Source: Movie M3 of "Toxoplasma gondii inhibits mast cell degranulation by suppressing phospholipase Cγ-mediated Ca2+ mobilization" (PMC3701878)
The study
The authors infect cultured RBL-2H3 mast cells with Toxoplasma gondii tachyzoites and examine signalling through the IgE receptor FcεRI, including calcium, within about the first hour of infection. Cells are sensitised with anti-DNP IgE and stimulated with the multivalent antigen DNP-BSA.

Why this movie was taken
It is the infected-cell movie of a pair; Movie M2 shows uninfected cells. Cells are loaded with the calcium indicator Fluo-4 (green, brighter when cytoplasmic calcium rises). Parasites are the RH-tomato (Type I) strain, expressing a red fluorescent protein; they appear red to orange. The fluorescence appears overlaid on a grey transmitted-light image. Single panel, live confocal imaging at 0.5 Hz (one image every 2 s); the file plays at 12× speed and appears to repeat frames. Antigen (10 ng/ml DNP-BSA) is added during the recording, when indicated in the movie. No scale bar or clock is visible in the two frames checked.

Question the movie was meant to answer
How does Fluo-4 signal in individual cells of an infected culture behave over time, before and after antigen is added?

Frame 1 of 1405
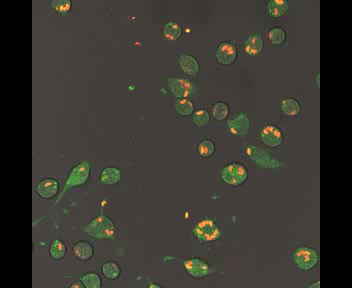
These are RBL-2H3 mast cells, whose FcεRI receptors hold anti-DNP IgE. Normally, multivalent DNP-BSA crosslinks that IgE, and Lyn and Syk then activate PLCγ. The IP3 it produces empties ER calcium, and store-operated channels opened by STIM1 sustain the rise, often as oscillations, which drives degranulation. Fluo-4 reports this cytoplasmic calcium. The experiment asks how that response behaves in cells harbouring RH-tomato tachyzoites, which invade actively and live in a parasitophorous vacuole.

The culture is already heavily but unevenly infected. Many cells hold one to a few parasites, and one holds a ring of about ten around a clear centre, probably the nucleus. If this is within the first hour, such loads reflect repeated invasion rather than replication. A few cells show none in this plane, offering possible internal comparisons, and a few tachyzoites lie free between cells. Most hosts are rounded, while some remain spread or spindle-shaped.

Nothing in this frame indicates that antigen has been added. Fluo-4 is mostly dim to moderate, consistent with resting calcium. The spindle cell and some parasite-laden cells are brighter, but one image of a single-wavelength dye cannot separate raised calcium from dye loading or cell thickness. Changes within each cell will be the real test.

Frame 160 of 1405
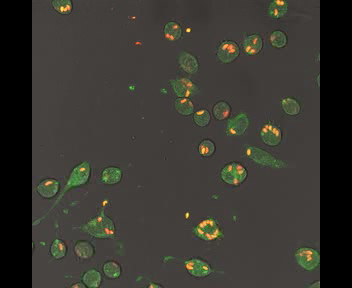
The mast cells remain in a calcium-quiet state. Fluo-4 keeps roughly the same level in each cell, with no flash, wave or stepwise rise at these sampled moments, and nothing yet marks antigen addition. Without crosslinking, the IgE-loaded FcεRI should not be driving PLCγ. The steady signal also suggests that carrying parasites does not by itself cause large calcium swings here, although brief spikes could be missed. The brighter cells stay bright without fluctuating, which favours dye loading or thickness over active signalling.

The hosts are alive and mobile: one spread cell reshapes a brighter margin, probably a ruffle. Most tachyzoites hold their places and do not multiply, as expected for parasites settled in vacuoles.

One round cell that seemed parasite-free gradually gains tomato signal at its edge, while a parasite in another cell fades. Both probably reflect movement through the confocal plane, though late entry is possible in the first. Cells lacking visible parasites are therefore not secure uninfected controls.

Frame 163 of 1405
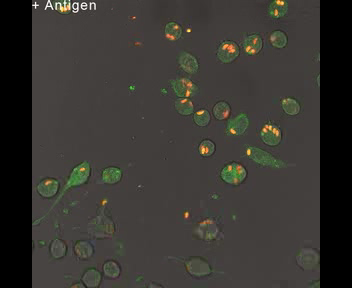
The mast cells now meet DNP-BSA, as the antigen label marks, but no calcium response is visible yet. Where fluorescence is still recorded, Fluo-4 stays near its earlier level in round, spread and spindle-shaped hosts alike. That is expected only moments after addition: antigen must mix and diffuse to the cells, crosslink enough IgE-FcεRI and build up Syk, PLCγ and IP3 signalling. In RBL cells this lag is commonly tens of seconds or longer at low antigen doses, so the silence does not yet show that infection blocks the receptor.

The abrupt dimming of the lower cells is not a calcium fall, lysis or parasite escape. Fluo-4 and tomato disappear together below a nearly straight boundary that cuts through the heavily infected cell with its parasite ring, while cell outlines persist in transmitted light; fluorescence acquisition was probably interrupted during the addition. Those cells cannot be scored at this moment.

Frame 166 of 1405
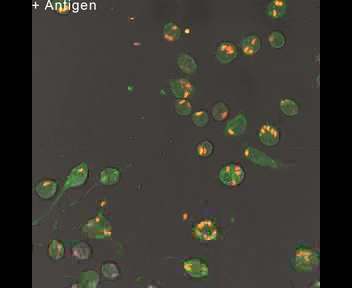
The mast cells still show no calcium response to DNP-BSA. In the continuously recorded cells, Fluo-4 is essentially unchanged, including in the bright spindle cell and the neighbouring host with several parasites. Only a few movie frames have passed, probably one or two acquired images, so IgE-FcεRI crosslinking may scarcely have begun. The silence cannot yet be read as either a normal lag or an effect of infection.

The lower cells brighten, but this is not a calcium rise: Fluo-4 and tomato return together, in blocky patches that cut across cells, while some neighbours remain grey. This supports the earlier reading of an interruption in the fluorescence record. The heavily infected host has kept its ring of tachyzoites, so neither lysis nor egress caused the dimming. All cells shift slightly together, which suggests a disturbance of the dish during addition rather than migration. The lower cells need a fresh, stable baseline before being scored.

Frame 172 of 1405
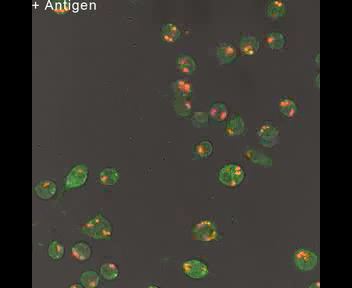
The mast cells have still not produced a clear calcium response to DNP-BSA. Fluo-4 in the lower cells has returned to about its earlier level, and slight brightening in a few hosts is not shared across the culture.

The sudden rearrangement of tachyzoites is too fast and widespread to be invasion or egress. Within a few frames, hosts that looked empty show parasites, while others lose them, including the small round cell whose single parasite disappears and the ring host, now showing a partial arc. Free tachyzoites and the spindle cell's long process fade together. The optical section has therefore probably moved up from the glass, perhaps when antigen was added, so the process need not have retracted.

This view corrects my suggestion of parasite-free internal comparisons: at least two such hosts carry parasites at another depth. Fluo-4 now samples different cytoplasm, so calcium changes need a new baseline from this plane.

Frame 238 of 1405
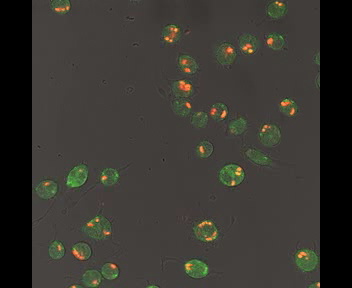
The mast cells have still not answered DNP-BSA. Across rounded, spread and spindle-shaped hosts, Fluo-4 holds near its new baseline, with only small flicker and no flash or spreading wave. About 30 s have passed since addition. At this antigen dose, crosslinked FcεRI may need longer to build enough Syk, PLCγ and IP3 to release ER calcium: in the companion movie of uninfected cells, only about one in forty has burst by this point. A normal lag and suppression by infection therefore remain indistinguishable.

The focal plane is steadier, and most tachyzoites keep their places inside hosts, with no sign of egress or replication. The ring host's partial arc persists through fully refreshed images and then fills back in gradually, so the section probably sits above the original plane and eases slowly back. Fine tethers now show in transmitted light beside cells whose processes have lost their Fluo-4, probably filopodia, retraction fibres and the long process of the spindle-shaped host at left. Its process therefore persists and has only left the fluorescent section.

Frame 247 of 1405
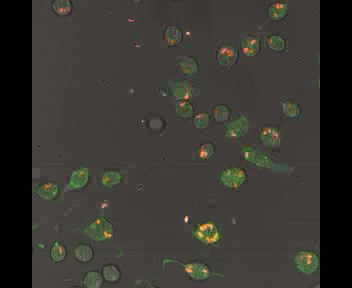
The mast cells still show no separable calcium response to DNP-BSA, because the optical section has moved and each cell now presents different cytoplasm. Hosts below a straight line across the field change first, as if focus jumped partway through a scan, and the upper cells follow in an incompletely refreshed image. Free tachyzoites reappear between hosts and the bipolar cell at the bottom regains two thin processes, so the section has probably returned toward the glass. Three round hosts at lower left lose visible parasites and look nearly grey. Fluo-4 and tomato drop together, which fits a change of depth, perhaps with a brief loss of fluorescence, better than egress or a calcium fall.

The ring host brightens, but its parasites do too, so this is not evidence of FcεRI signalling. Cell processes and free parasites vanished and returned together, too abruptly for regrowth or fresh egress, which supports the earlier focus shift. Calcium must be judged within this plane once it is stable.

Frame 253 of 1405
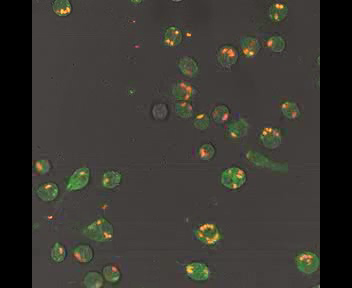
The mast cells still show no shared calcium response to DNP-BSA: most hosts keep low to moderate Fluo-4, and the few brighter ones change abruptly with the optical section rather than as a spreading rise. The section has probably moved back up from the glass. The bipolar host at the bottom loses both thin processes and looks brighter and more compact, while free tachyzoites near the ring host vanish. Because this happens in one step, it is unlikely to be retraction, invasion or FcεRI signalling.

Two of the three round hosts that had seemed empty again show tachyzoites, which confirms they never lost them. The ring host keeps its load throughout, and I see no egress. The plane near the glass lasted only briefly, so the baseline must be reset again.

Two round cells are newcomers, probably loosely attached cells carried by the medium after the addition. One enters at the left edge already carrying tomato signal. The other is moving toward the upper column of hosts; only its transmitted-light outline has been drawn so far, so its lack of Fluo-4 and tomato says nothing yet about dye, infection or signalling.

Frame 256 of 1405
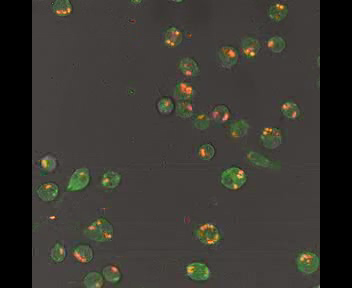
The mast cells still show no shared calcium response to DNP-BSA. Most hosts hold low to moderate Fluo-4, with no flash or wave, while their visible parasites change with the optical section.

The round newcomer by the upper column proves to be a Fluo-4-loaded host carrying at least one tachyzoite. It gains both signals together while shifting toward its neighbours, so its brightening reflects image refresh or depth rather than FcεRI signalling or a fresh invasion. The small round host that entered at the far left edge also shifts, and its fluorescence lags behind its transmitted-light outline. Both are probably loosely attached cells nudged by the medium, since most neighbours stay put.

The section is probably still settling away from the glass: the spindle cell's tail shortens, two free tachyzoites fade and another host reveals parasites more clearly. Egress or retraction would not be expected to occur in so many places at once. A calcium baseline is still not secure.

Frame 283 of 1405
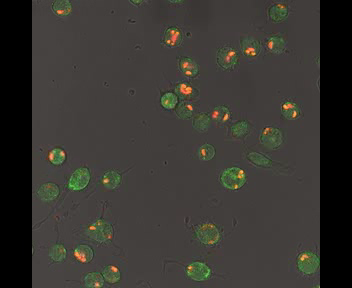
The mast cells still mount no clear calcium response about 48 s after DNP-BSA. Once the picture refreshes, Fluo-4 stays nearly level in each host, including the brighter teardrop and bipolar cells, with no wave or shared rise. This gives a usable baseline, though the section is still creeping: the ring host's tachyzoites fade steadily while its Fluo-4 falls much less, as expected if focus keeps rising from the glass. The silence fits weak IP3 signalling, but a long lag at this antigen dose remains possible.

The cells have kept their thin processes: transmitted light shows them beyond the hosts' Fluo-4, including the spindle cell's tail, so the shortening I described was optical. Several free tachyzoites likewise remain as dark bodies where their tomato signal faded, so they neither invaded nor left.

Two round, weakly attached hosts keep drifting, one into contact with its neighbours. The other gradually reveals a second tachyzoite at its opposite edge, probably as it rolls; no parasite is seen entering.

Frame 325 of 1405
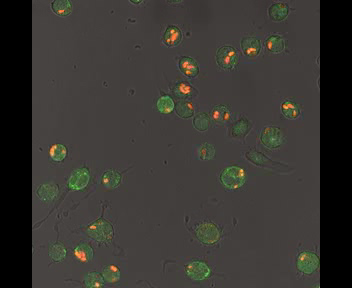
The mast cells remain calcium-quiet about 65 s after DNP-BSA. No host shows a Fluo-4 flash, wave or sustained rise. That is not yet evidence of weak FcεRI-to-IP3 signalling: in the companion movie of uninfected cells at the same antigen dose, only one of about 36 cells has burst by this time. Mixing, IgE crosslinking and slow build-up of PLCγ activity are enough to explain the silence so far.

The section keeps drifting slowly, probably upward. The flat spindle cell dims, the ring host's tachyzoites fade while its Fluo-4 largely persists, and a nearby round host's single parasite weakens. Many other parasites stay bright, and those lying higher in one large round host even brighten, which argues against bleaching or a culture-wide loss. The spindle cell's dimming is thus unlikely to be a calcium fall.

The loosely attached bright host slides along its neighbours as its parasite signal moves from centre to edge, so it is probably rolling; its slight brightening is not good evidence of signalling.

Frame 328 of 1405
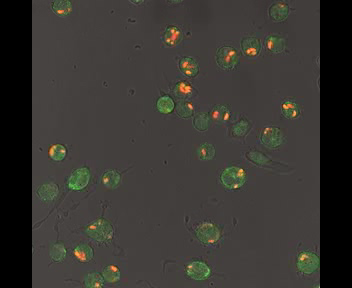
The mast cells remain calcium-quiet: no host shows a Fluo-4 rise that stands apart from the small, scattered shifts in signal. The interval is only about 1.2 s, less than one acquired image, so it adds nothing to the question of whether FcεRI signalling is weak.

The tachyzoites stay in their hosts, though their visibility changes in one step. Parasites in the ring host and in the small round host above it regain tomato signal, and a larger host nearby shows its cluster more clearly. Meanwhile, the loosely attached bright host largely loses its edge spot and one parasite in an oval host fades. Invasion or egress would not be expected at so many sites at once. The hosts that had been fading over the previous minute fraction are the ones that recover, so the section has probably stepped back toward the glass, reversing the slow upward drift, and the picture is only partly redrawn.

The spindle cell also recovers some Fluo-4, too slightly to count as signalling and in line with the change of depth.

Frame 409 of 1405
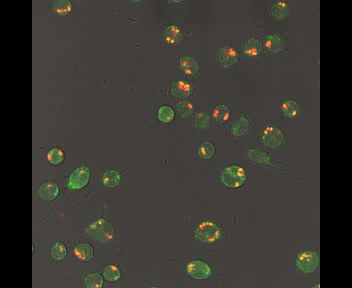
The mast cells stay calcium-quiet about 1.6 min after DNP-BSA. No host shows a Fluo-4 spike, wave or sustained rise. A normal lag is still a sufficient explanation: in the companion movie of uninfected cells at the same dose, only about five of 36 have burst by now. Limited FcεRI-driven IP3 release remains possible but has gained little support.

The ring host regains its crown of tachyzoites early in the interval, in the positions they held before, so these are resident parasites returning to view rather than new entries. Two round hosts at lower left that had looked empty also show a parasite, and faint tomato returns to bodies lying outside cells. The section has probably eased back toward the glass. Infection is thus more widespread than any single plane suggests.

The bright, loosely attached host keeps sliding past its neighbours, and its parasite reappears at the lower edge, consistent with rolling. One pale host beside it blurs, probably by leaving focus, so its lower Fluo-4 is not a calcium fall.

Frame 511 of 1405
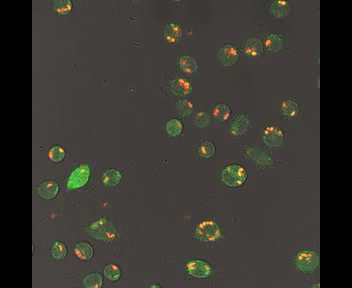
One infected mast cell has begun to spike. The teardrop-shaped host brightens throughout its body, falls back to baseline, and does this at least three times, still high at the end, while its neighbours stay level. Its outline and tachyzoite hold still, so this is a real cytoplasmic calcium rise and not a change of depth. Each burst is probably IP3-driven release from the ER, cleared within seconds by SERCA and plasma-membrane pumps. At 25-30 frames per second, the bursts seen are roughly 15 s apart, though some could be missed.

Onset about two minutes after DNP-BSA fits FcεRI signalling with a long lag, but a spontaneous or parasite-triggered oscillation is possible. Carrying a parasite therefore does not abolish a host's calcium release. The near-silence elsewhere still fits weak or sub-threshold IP3 signalling.

The loosely attached round host keeps drifting and rolling, its parasite moving to the opposite edge. The spindle cell's fading looks optical.

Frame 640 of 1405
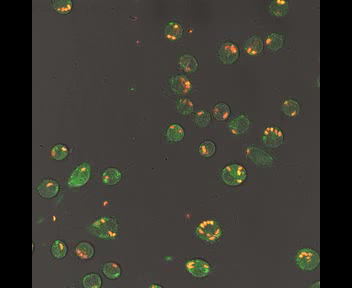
The teardrop host is still the only mast cell with clear calcium bursts, now about 3.2 min after DNP-BSA. It completes the burst in progress at my last note, then floods with Fluo-4 twice more, each time through the whole body to about twice baseline, and ends low. Peaks now come about 19 and then 24 s apart, against the 14-18 s of the first cycles, so the oscillation is slowing while its height is only slightly reduced. Full return to baseline within seconds implies effective clearance by SERCA and plasma-membrane pumps rather than a sustained plateau from store-operated entry, and the nearly full height of each burst implies that the ER refills between them. The longer pauses probably mean that IP3 takes longer to reach the release threshold. Other hosts, with similar or heavier loads, stay level; parasite number alone does not explain which cell fires.

Free tachyzoites sharpen and faint Fluo-4 patches appear beside hosts, probably thin processes, as the section eases toward the glass. One free tachyzoite on the left repeatedly changes orientation, possibly pivoting while attached. The drifting round host now shows two parasites, probably through rolling rather than invasion.

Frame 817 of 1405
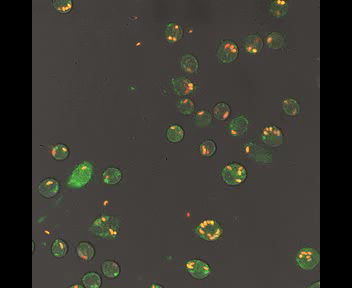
A second mast cell has fired. The round host beside the teardrop cell, with one tachyzoite, floods evenly to about 2.7 times its baseline and returns within seconds, about 3.9 min after DNP-BSA, while its outline and parasite hold still. This is a genuine cytoplasmic calcium burst. It comes some 5 s before one of the teardrop host's own bursts, with no wave crossing between them, so the two cells are probably coincident rather than coupled.

The teardrop host bursts three times in this interval, still to about twice baseline, at a steady spacing of some 25 s. Its stores have not run down, which implies that the ER refills between releases through SERCA, probably helped by store-operated entry. Other hosts stay level, so any FcεRI signalling remains sub-threshold, delayed or blocked there.

The free tachyzoite on the left turns and advances about two body lengths in 70 s while other free parasites stay put, which argues against flow. It is probably moving actively, but at roughly 0.2 µm/s if it is 6-7 µm long, slower than the mean of about 0.6 µm/s reported for RH tachyzoites in Matrigel [PMC3906025]; passive creep is possible. No entry or egress is seen.

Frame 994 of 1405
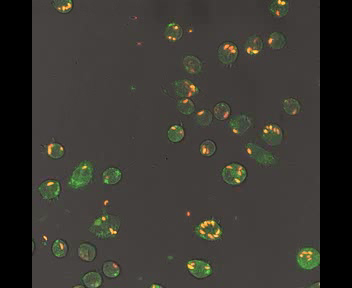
Calcium release has spread to three more mast cells, making five by about 5.5 min after DNP-BSA. The broad host just above the spindle cell bursts three times, about 17 and 12 s apart, to 1.6-1.8 times baseline. The infected host cut off by the lower edge flashes brightly twice, 24 s apart. The spindle cell fills evenly with Fluo-4 twice, about 28 s apart, the second time to twice its baseline. In the broad and spindle hosts the parasites neither brighten nor move with the bursts, so these are calcium rises rather than changes of depth. The round host beside the teardrop cell fires its second burst, about 96 s after its first. Each cell keeps its own rhythm and no wave links them, as expected if every cell's IP3 crosses threshold independently.

The teardrop host takes some 34 s to burst again, less strongly, and ends in only a weak rise; its IP3 drive or its stores are probably weakening. Most other infected hosts stay level.

More hosts now show fine bristles, probably filopodia or retraction fibres, although a depth change could reveal existing ones. The free tachyzoite on the left repeatedly turns while advancing less than one body length, making pivoting or tight circling more likely than the forward gliding I suggested.

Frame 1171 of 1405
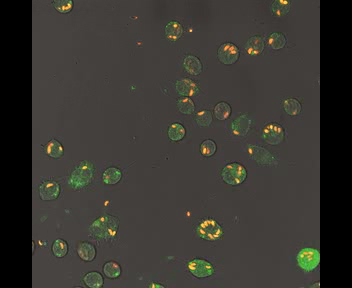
The right-edge mast cell, which holds about five tachyzoites, has begun to fire, with a first burst about 5.6 min after DNP-BSA. It floods to nearly three times baseline, is quiet for 48 s, then bursts twice more only about 19 s apart, the second as the interval ends at 6.7 min. Its parasites hold their places, so this is a real calcium rise, probably IP3-driven ER release with refilling between bursts. The shortening gap suggests that its IP3 drive is still building.

Other hosts fire on their own schedules, with no spreading wave. The host at the lower edge flashes strongly twice, 18 s apart, after a weaker rise; the round host beside the teardrop cell bursts a third time, less brightly; the spindle cell fills evenly twice, 20 s apart. The bipolar host at the bottom, with several parasites, brightens once to about 1.5 times baseline and fades over about 10 s. The teardrop host manages only weak rises and fades, suggesting that its IP3 drive or stores are weakening. Seven infected hosts have now released calcium, including single-parasite and heavily loaded ones, while most stay level.

The free tachyzoite on the left swings away and partly back, shifting about one body length overall. This suggests pivoting, tight circling or the back-and-forth pendulum gliding described in isolated tachyzoites [PMC11631758].

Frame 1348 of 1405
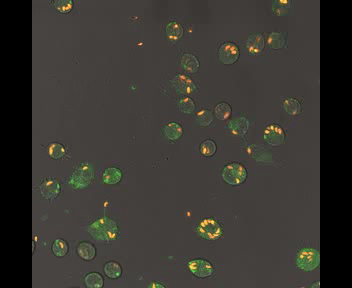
The right-edge mast cell now oscillates quickly, bursting four times between about 7.0 and 7.7 min after DNP-BSA at intervals of 12-17 s. Its peaks fall slightly while the level between them climbs about 1.5-fold, so each burst starts before the last has cleared. Store-operated entry may be adding to repeated ER release, though incomplete pumping would look similar. The parasites keep their places, so depth is an unlikely cause.

The broad host beside the free tachyzoite at lower left, with about three parasites of its own, has started a regular rhythm: three bursts to about 1.6 times baseline, 16-17 s apart. A small round host near the teardrop cell fires once at the end, bringing the infected cells that have released calcium to nine. The host above the spindle cell resumes with two bursts, the lower-edge host flashes once, strongly, and the spindle cell brightens once. The bursts stay out of step. Most other infected hosts stay level, so signalling is partial rather than absent.

A thin process links the broad host to the free tachyzoite, as it did at the start of the movie, and no invasion follows. It is perhaps a filopodium or retraction fibre with the parasite attached. The spindle cell keeps its tail while its Fluo-4 turns patchy between bursts.

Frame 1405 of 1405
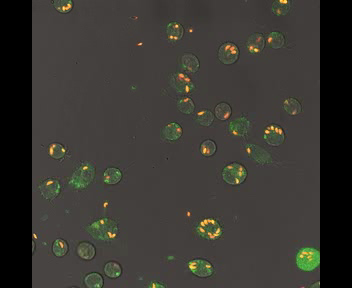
The right-edge mast cell is still oscillating as the movie ends, about 8.3 min after DNP-BSA. Its Fluo-4 climbs to a peak, sinks over roughly 10 s, then floods the cell again about 13 s after the first peak. Its tachyzoites hold still throughout, so ER release and refilling remain the likely cycle. The level between bursts stays above the original baseline, perhaps with help from store-operated entry.

The broad host by the free tachyzoite keeps its rhythm, bursting twice 14 s apart. The teardrop host, nearly silent for a couple of minutes, bursts once more to about 1.5 times baseline, so its stores and receptor signalling were not lost. The spindle cell fills evenly once more, then dims, a modest calcium burst. These cells peak at different moments, so release is independent. Most other infected cells stay level. Calcium release in this culture thus looks late, partial and unsynchronised; what infection contributes needs comparison with uninfected cells.

The free tachyzoite near the broad host remains outside, and I see no invasion or egress.

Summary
In mast cells, DNP-BSA crosslinks IgE-bound FcεRI. Syk and PLCγ normally then generate IP3, which releases ER calcium, while store-operated entry through STIM1 and Orai1 sustains the response; oscillations are a hallmark of it [PMC4133723]. Before antigen (about 1 min), the infected cells stay quiet. Each acquired image spans about five file frames, so a frame is about 0.4 s.

After the antigen label appears (frame 163), no host bursts for about 1.8 min, while focus shifts and incomplete image updates obscure some intervals. The teardrop-shaped host then fires (frame 439) and repeats, first every 14-18 s, then about every 25 s, and later weakly. A neighbouring round host bursts at 742 (3.9 min). By frame 994 (5.5 min) the host above the spindle cell, the spindle cell and a lower-edge host have joined. The right-edge host, with about five tachyzoites, starts near frame 1000 and is still bursting at the end (8.3 min). Three more fire late. Each burst floods the whole cell and usually clears in 5-10 s, which fits ER release and refilling, and cells keep separate rhythms. Parasites stay in place without visible replication, egress or confirmed invasion.

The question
Fluo-4 is steady in individual cells before antigen (frames 1-160). Afterward, nine of about 30 infected hosts give bursts, starting 1.8-7.9 min after antigen (for example frames 439, 742, 838, 901, 916, 1000, 1159, 1237 and 1345). The rest stay near baseline. In the uninfected companion movie M2, scored the same way over the same time, about 27 of 36 cells burst, with a median start near 3.8 min against about 5 min here. The first uninfected cell fires at about 20 s and most also wait minutes, so a long lag is normal at this dose. Several uninfected cells merge their bursts into a sustained plateau; no infected host does so fully, although the right-edge host's level between bursts rises.

Carrying parasites therefore does not abolish calcium release, but fewer infected cells respond, later and without a plateau. This fits weakened FcεRI signalling. It rests on one field of each kind, and the infected cells are also rounder and less spread, so attachment, IgE loading or dish-to-dish differences could contribute. The movie cannot show that antigen caused each burst.

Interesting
First, parasite number does not predict firing: the ring host, with about ten tachyzoites, stays quiet, while hosts with one parasite and the right-edge host with about five fire. Receptor occupancy, attachment or time since invasion might matter more. I am fairly sure of the mismatch, but not its cause. Labelled IgE, recorded invasion times and z-stacks with calcium imaging could test it.

Second, the long-tailed host on the left in frame 1 is the teardrop cell that fires first, and it ends broad and bristly without an evident tail, even though the section is again near the glass. This could be actin remodelling through FcεRI or infection. Confidence is moderate, because thin processes vanish with focus. A membrane or actin marker in z-stacks, with and without antigen, would test it.

Third, several tachyzoites stay outside hosts throughout. One sits by a broad host's thin process in both frames 1 and 1405. Another, on the left, turns repeatedly and creeps a few body lengths over several minutes without entering a cell, so it is probably alive. They may be attached but unable to invade, and some may be nonviable. I am confident of their persistence, less so of contact. Viability dye and inside/outside SAG1 staining would distinguish these possibilities.

